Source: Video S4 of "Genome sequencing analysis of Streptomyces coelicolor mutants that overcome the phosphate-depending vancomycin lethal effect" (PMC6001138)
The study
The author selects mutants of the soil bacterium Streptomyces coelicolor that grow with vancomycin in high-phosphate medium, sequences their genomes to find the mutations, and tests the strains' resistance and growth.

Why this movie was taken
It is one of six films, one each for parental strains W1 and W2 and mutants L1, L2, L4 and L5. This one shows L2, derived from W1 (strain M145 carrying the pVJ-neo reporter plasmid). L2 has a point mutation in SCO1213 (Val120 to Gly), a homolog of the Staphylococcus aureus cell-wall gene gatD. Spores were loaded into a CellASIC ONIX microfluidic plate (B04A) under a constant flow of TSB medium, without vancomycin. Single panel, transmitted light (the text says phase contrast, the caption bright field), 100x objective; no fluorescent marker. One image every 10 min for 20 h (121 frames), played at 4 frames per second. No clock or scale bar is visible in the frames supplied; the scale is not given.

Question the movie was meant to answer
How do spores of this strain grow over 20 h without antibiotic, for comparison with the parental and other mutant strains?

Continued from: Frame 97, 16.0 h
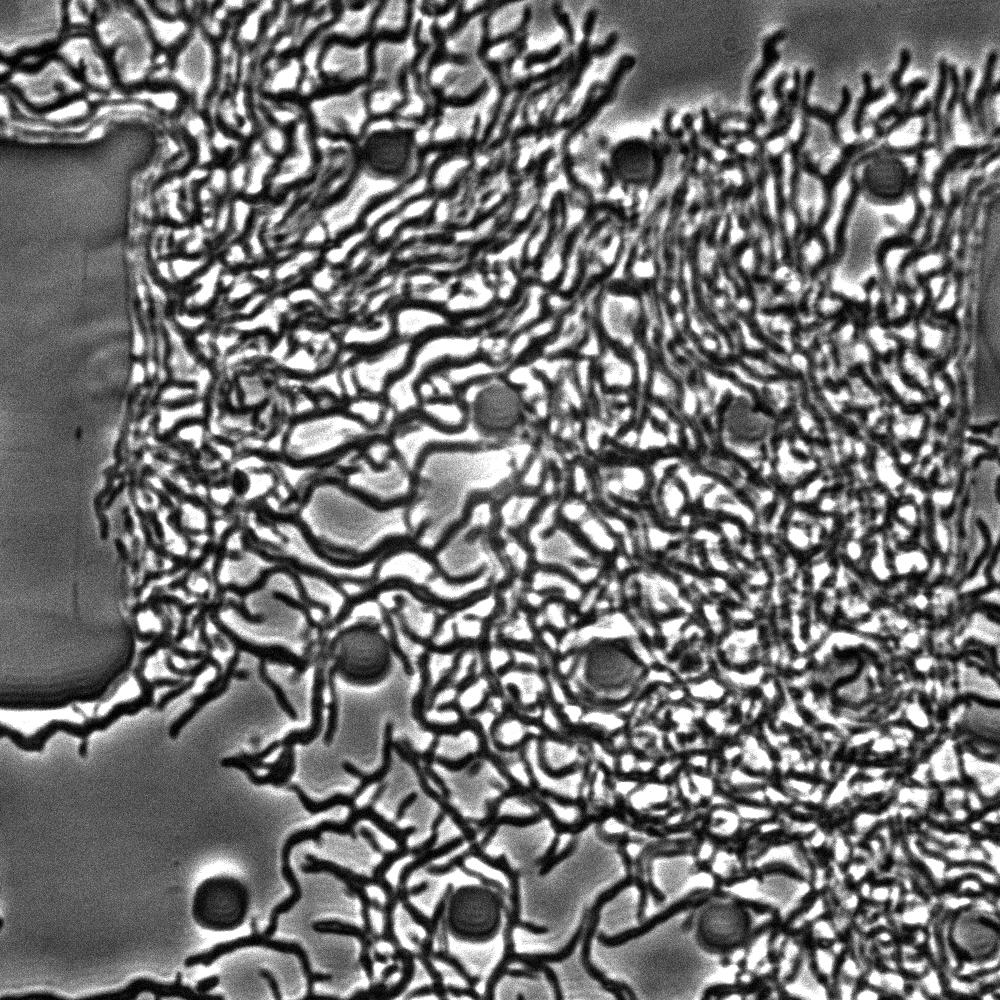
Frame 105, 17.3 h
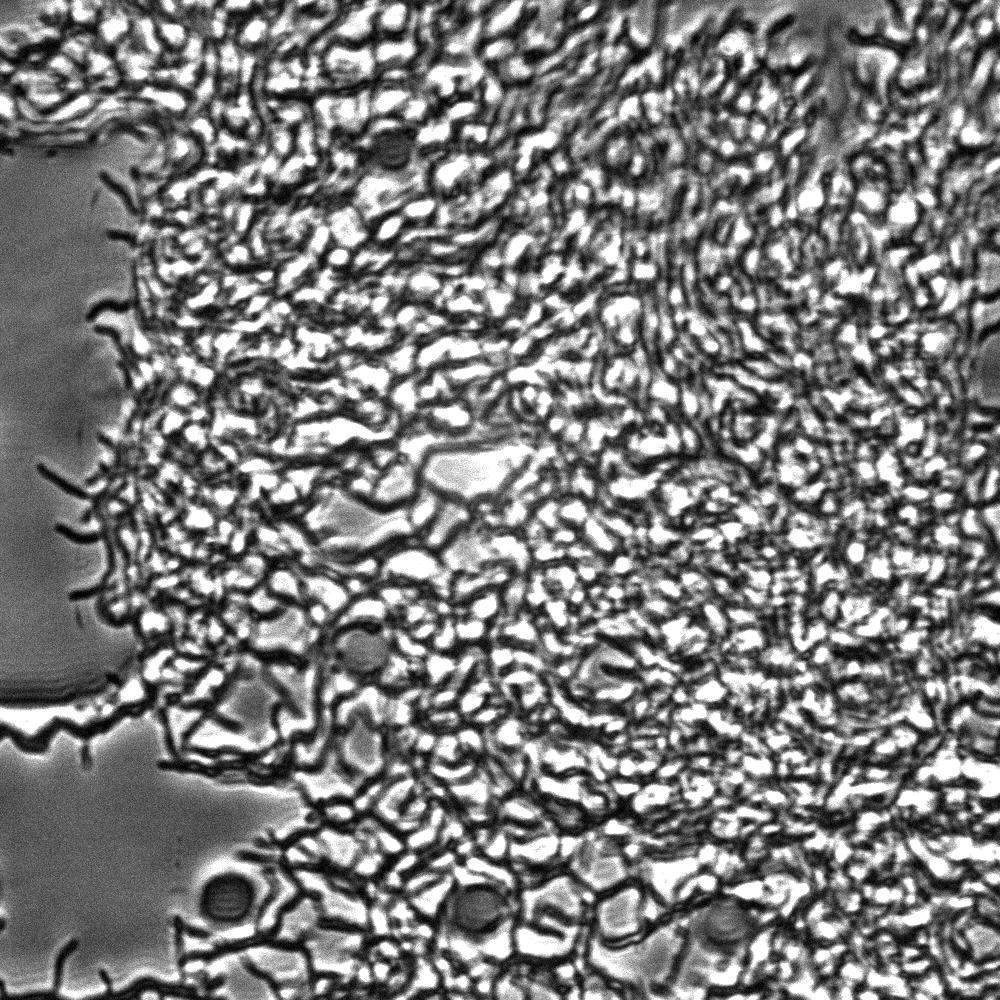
The L2 mycelium is turning from a flat network into a thick, layered mat, as crowded tips increasingly grow over and under older hyphae. Front advance and infilling nearly close the upper gap, and individual hyphae in the interior blur because they overlap in depth.

Hyphae appear across the upper post by 16.5 h, and the central and right-hand posts are largely overgrown by 17.3 h, whereas posts in the sparse lower-left region stay clear. This match with local density suggests many turgid hyphae together pry polymer from glass, perhaps lifting the roof. Along the left wall, the faint boundary reaches toward both corners and its curved ends retreat from about 16.0 to 17.0 h; separate tips then enter at many points from about 16.5 h and lengthen. Detachment therefore seems to run ahead of the hyphae, which extend into the space it opens.

Growth stays uneven: the pocket below the central post persists and the hypha under the left wall barely changes, probably through few active tips. Near the late spore, outgrowths creep left and help enclose a new pocket. Overall, SCO1213 Val120Gly still permits vigorous wall synthesis.

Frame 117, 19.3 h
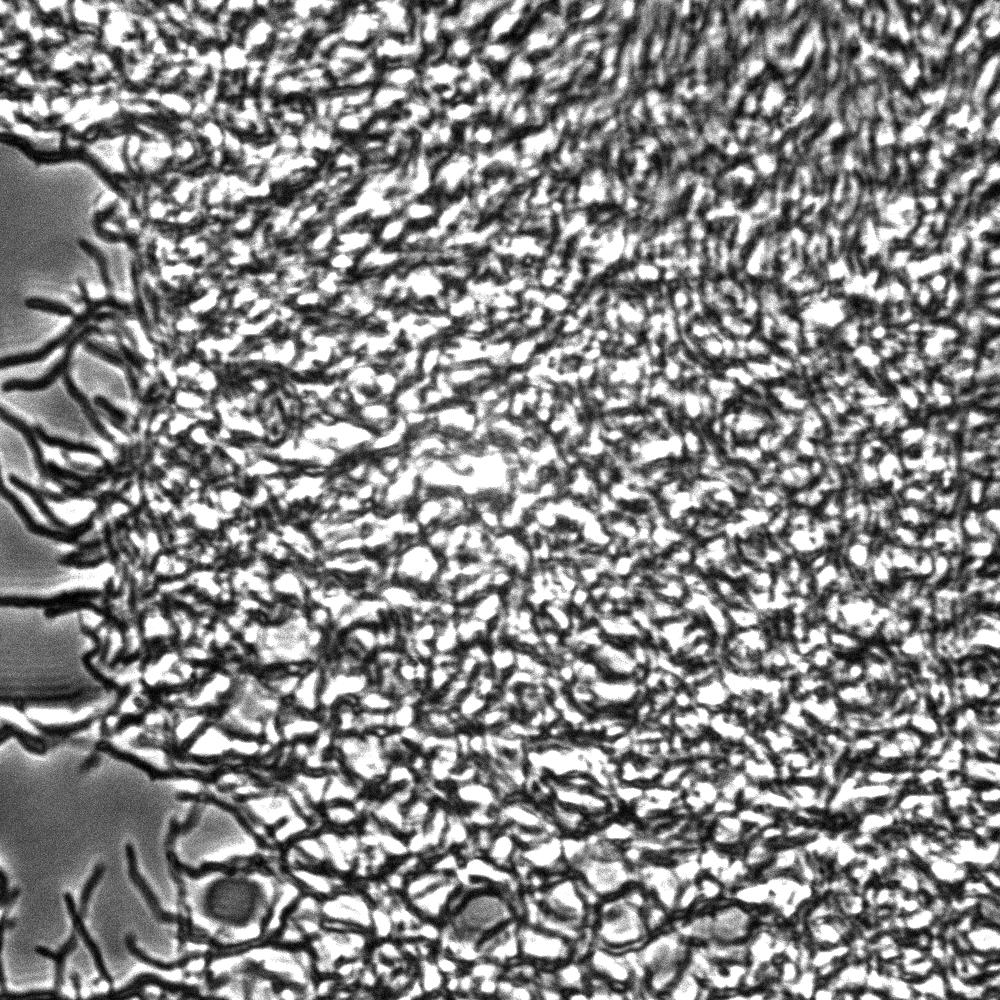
The L2 mycelium is finishing its takeover of the open chamber, and its most visible expansion is now at the margins. Along the left wall, hyphae that entered as short tips keep lengthening beneath the polymer. One leaves the field by about 18.3 h, and another forks by 18.0 h, with one arm leaving the field by about 19.2 h. These tips still drive turgor-powered extension and branching in a tight gap, where they probably face less crowding than in the mat.

The pocket below the central post stays largely open until about 18.5 h, then hyphae intrude on it and partly fill it by 19.3 h. Its emptiness was therefore a long delay, not permanent arrest, though tips from other layers may have done the filling.

The post beside the lower-left network is overgrown by about 18.3 h as local density rises, supporting wedging by many hyphae. Farther down, hyphae encircle the last clear post, and those from the lower edge lengthen and branch. No spore chains are recognisable; growth appears vegetative, with no sign of a general SCO1213-linked stall.

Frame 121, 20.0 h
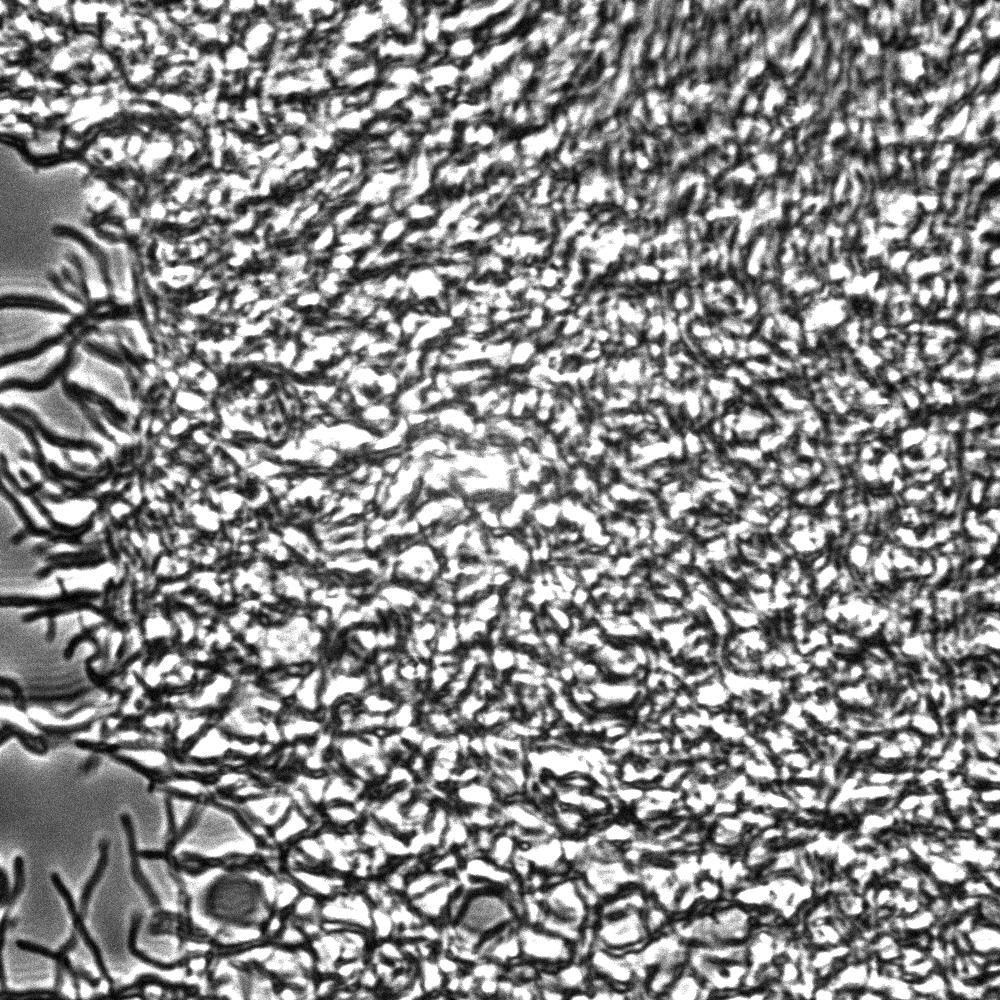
The L2 mycelium ends the film still growing, with tip extension and new branching clearest where hyphae spread beneath the left wall. The second arm of the forked hypha leaves the field by about 19.5 h, and a side branch from near the fork follows by 19.8 h. Behind it the curved neighbouring hypha lengthens, and short side shoots extend near the fork by 20.0 h. Farther down, a straight hypha gains short lateral projections, probably new branches, though crossing hyphae could look similar. Tips near the lower-left edge also advance steadily. DivIVA complexes probably still form behind leading tips, supported by turgor and continuing precursor supply.

Within the mat, the pocket below the central post is narrowly reduced, but overlap hides individual growth and the fate of ungerminated spores.

This film shows that SCO1213 Val120Gly permits sustained vegetative growth without vancomycin after asynchronous germination. It does not measure lipid II amidation or exclude a modest cost; that needs quantitative comparison with parental W1 over replicate fields.

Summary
*S. coelicolor* L2 grows as a network that multiplies its growing tips. Spores germinate, tubes extend at their ends (in other work, through DivIVA-directed peptidoglycan insertion), and branches add new sites of wall synthesis. None of about two dozen spores had a clear tube at 2.5 h, though one had swollen by about half. It budded at about 3 h and a second by 5 h. The first branched by 6.7 h. From 8 to 12.5 h tip number climbed steeply while leading tips kept a fairly steady pace, so biomass growth came mainly from branching. Two delayed spores swelled from about 7 h but put out tubes only near 12 h, and hyphae entering from outside the field contributed too. The two main mycelia met at about 14 h without visible avoidance and merged into a layered mat by 17.3 h. Hyphae overgrew posts and penetrated beneath the right wall from about 12.8 h and the left wall from about 15.2 h, probably driven by turgor. They were still extending and branching there at 20 h. No spore chains were recognisable.

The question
Without vancomycin, L2 spores germinate unevenly, then grow vigorously as branching vegetative mycelium that nearly fills the chamber. The movie answers clearly for this field: the spores are ungerminated at 0.0 h, two germlings are established by 7.5 h, branching is extensive at 12.5 h, a mat is present at 17.3 h and growth continues at 20.0 h. The companion films give a rough comparison. Parental W1 also germinates unevenly from about 2.5 to 3 h, but its hyphae branch more sparsely and leave open space at 20 h, although a leading tip advances about as fast as in L2. Mutant L1 builds a dense mat, as L2 does. L2 therefore shows no obvious growth defect here; its denser growth appears to come from more branching, not faster tips. These are single fields with different spore numbers and chamber positions, so a modest cost or benefit of SCO1213 Val120Gly remains possible, and overlap prevents counting tips late in the film.

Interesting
First, only about four of roughly two dozen spores visibly germinated by 12.5 h, after delays of about 3 to 12 h, and two of them swelled for some five hours before forming a tip. The delay thus lies partly between swelling and polarity. The rest could be dormant, dead or inhibited by neighbours. I am confident of the asynchrony, not its cause. Viability staining and germination-time curves for L2, W1 and a repaired SCO1213 strain would separate these.

Second, hyphae penetrate beneath polymer walls and overgrow posts, mostly where the mycelium is dense. A faint boundary moves through the left wall ahead of the tips, which favours turgor peeling polymer from glass over use of gaps already open. Mutant L1 also enters its wall, so this is not special to L2. Penetration is clear; the mechanism is fairly likely. Varying medium osmolarity and polymer stiffness, with imaging in depth, would test it.

Third, L2 branches densely, and some tips end in forks. The T shape at 12.3 h was a turn followed by a branch on the outer corner, matching the reported preference for outer bends and branching from foci shed by the tip [PMC3297577]; the fork at 12.7 h could be that or a true split. In other work, excess kinase AfsK disassembles the tip complex [PMC13432765]. A link between SCO1213 and branching is speculative. DivIVA-GFP imaging and branch counts in L2, W1 and a repaired strain would decide.

